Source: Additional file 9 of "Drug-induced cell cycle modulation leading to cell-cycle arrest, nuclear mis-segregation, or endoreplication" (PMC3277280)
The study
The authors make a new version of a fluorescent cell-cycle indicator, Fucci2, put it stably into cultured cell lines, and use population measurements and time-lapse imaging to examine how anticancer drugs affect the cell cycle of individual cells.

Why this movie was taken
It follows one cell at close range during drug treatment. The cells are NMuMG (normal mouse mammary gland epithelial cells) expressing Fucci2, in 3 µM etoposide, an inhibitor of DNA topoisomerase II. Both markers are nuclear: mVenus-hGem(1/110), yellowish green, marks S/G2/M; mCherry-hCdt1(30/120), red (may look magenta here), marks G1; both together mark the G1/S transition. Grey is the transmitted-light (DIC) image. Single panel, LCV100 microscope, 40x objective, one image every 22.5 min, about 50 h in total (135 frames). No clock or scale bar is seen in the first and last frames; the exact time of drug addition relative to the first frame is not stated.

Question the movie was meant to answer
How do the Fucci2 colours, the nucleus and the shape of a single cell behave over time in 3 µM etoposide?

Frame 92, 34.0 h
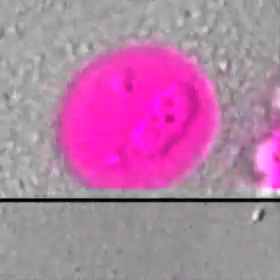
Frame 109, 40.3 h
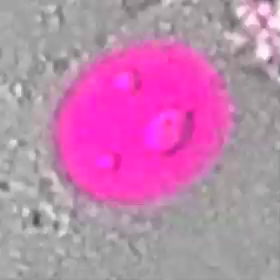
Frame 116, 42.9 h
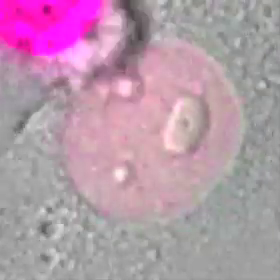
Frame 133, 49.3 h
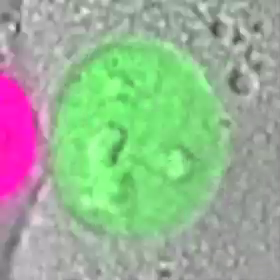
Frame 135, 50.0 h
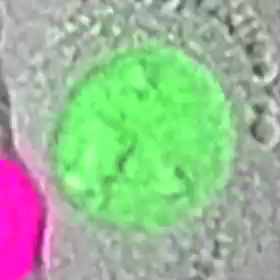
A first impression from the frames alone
Nucleoli compact before the cell re-enters S phase, then swell and become lobed within about an hour as mVenus-hGem returns. Seen: the long oval nucleolus shortens from about 38 h, just as mCherry-hCdt1 starts to fade. It is a small, smooth, sharply edged body at 40.3-42.9 h. By 44.0 h, the first sampled frame with clear mVenus-hGem, it has gained a second lobe, and by 45.5-47.0 h it is large and irregular, with enlarged companions. The compact form therefore spans the reporter switch. Inference: ribosomal RNA synthesis or rDNA organisation may be reset at S-phase re-entry, through Cdk-driven reactivation, rDNA replication, or release of damage-induced repression. The background mentions no nucleolar change. Alternatives are tilt, a focus shift, or better visibility once the dense mCherry-hCdt1 overlay fades; however, smooth, compact outlines are clear at 42.5-42.9 h, when the overlay is already pale.

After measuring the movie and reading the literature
One nucleolus shrinks, then regrows lobed
In one drug-treated cell that appears to start copying its DNA again without dividing, the main nucleolus (a ribosome factory) shrinks to roughly half its outline area, then returns to its earlier size within about an hour and becomes lobed as the cell-cycle colour turns from red to green.

The tests that would settle the meaning cannot be run here: no rRNA or DNA-synthesis label, no z-stack, and no untreated cell at this magnification. What remains is one clear event in one cell.

A mouse mammary cell in 3 uM etoposide skips mitosis, turns from green (S/G2) to red (G1), then returns to green. The first reader saw its nucleoli compact before the return to green, then swell and become lobed.

For the main nucleolus the shape change is real. Through most of the red phase it is a long oval with dark holes. From about 38 h, as red begins to fade, it shortens and loses its holes. In the corrected trace it falls from 2508 to about 1250 square pixels by 40.7-42.2 h, then returns to 2516 by 43.7 h and becomes two-lobed. An earlier trace gives about 40% loss; its apparent overshoot came from misplaced outlines and is withdrawn. Ordinary variation earlier was 2245-2874.

Two parts need narrowing. The small companion nucleoli did not visibly shrink, so this is one nucleolus, not the nucleoli. And regrowth starts by 42.9 h, slightly before green clearly dominates at 43.3-43.7 h.

Overlay colour does not explain it: the large form is visible under dense red and the compact form under pale red. The nucleus widens while the nucleolus shrinks. Shrinkage precedes contact with debris and a neighbour, but contact overlaps the minimum and regrowth. A flat nucleolus turning in a single plane remains possible.

One other movie of four opened was testable. At its single switch, the Additional file 11 nucleolus changes weakly in the same direction, partly obscured. The three wide-field movies cannot resolve it.

A fall and recovery of ribosomal-RNA production is the likeliest cause but is inference, and sparing of companions counts against a nucleus-wide version. A damage response limited to the main nucleolus fits nearly as well. Cdk-driven reactivation and rDNA replication are untested.

The searched text does not mention nucleoli. Additional file 8 displays this cell without comment; Figures 1, 3, 5 and 6 and Additional files 7 and 10 do not analyse it. The nearest paper opened, PMC6756913, describes Pol I inactivation and reactivation in damaged cells, with nucleolar growth on reactivation; PMC9385865 shows live compaction. What is left as new is the alignment with a Fucci2 switch in one endocycling cell: a modest lead, not a rule.

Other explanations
1. Damage response or recovery confined to the main nucleolus, coincident with the reporter switch (30%). For: continuous etoposide; companions spared; PMC6756913 describes asynchronous responses of nucleoli in one cell. Against: close timing to the switch, but in one clear cell.
2. Nuclear spreading or contact with a neighbour (15%). For: debris and a red neighbour touch and indent the nucleus at 111-118, overlapping the minimum and the regrowth. Against: shrinkage is already marked at 104-110, before contact; the nucleus is widening then.
3. Tilt, rotation or focus (10%). For: single plane; the body turns between 108 and 112; sparing of companions is also what a reorienting flat body would give. Against: holes vanish progressively, nuclear rim and companions stay sharp, and shrinkage precedes the turn. True volume change is not proven.
4. Overlay or display artefact (2%). Against: compact form is visible under pale red at 113-116, full-size form under dense red at 91-102.
The remainder is unassigned.

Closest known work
Nearest: PMC6756913 (opened, passages), doxorubicin, another topoisomerase-II-directed drug (established knowledge): inactivation and reactivation of Pol I with nucleolar segregation; volume growth on reactivation; nucleoli of one cell respond asynchronously. Same: reversible nucleolar change under damage. Differs: PML is the subject, and the passages read do not align it to S-phase entry.
PMC9385865 (opened, passages): CX-5461, an rRNA-synthesis inhibitor that others say acts on topoisomerase II alpha, makes HeLa nucleoli small, compact and round live within 15-20 min; cell-cycle dependent, described as irreversible. Differs: acute, no recovery or endocycle.
PMC6879204 (opened, passages): HeLa nucleolar size after mitosis and at G2/M; no G1/S point.
PMC8157237 (opened, passages): review; nucleolar size changes with Pol I rate in the cell cycle. Its reference list names activation of UBF by G1 cdk-cyclins (primary not opened).
PMC13743745, PMC10652021 (search abstracts only): nucleolar reorganisation or restoration after DNA damage.
Left as new: only the alignment of one nucleolus's shrinkage and recovery with a Fucci2 red-to-green switch in an endocycling cell.

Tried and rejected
Against the reading: companions did not visibly compact; the corrected trace shows recovery with no overshoot, replacing the inflated 2991-3154 px2; areas at 119-120 drift down to 2428 and 2180 within tracing error; contact with debris overlaps 111-118; the repeat in file 11 is weak.
Failed methods, not used: gradient segmentation, directional integration of DIC relief. Both hand traces were made by one unblinded reader.
Preferential mVenus in the nucleolus: R-G is already lower there than in the surrounding ring in red frames, so not separable from exclusion of red or DIC shading.
Literature searches found no report of this sequence at S-phase re-entry; that is not proof of absence.

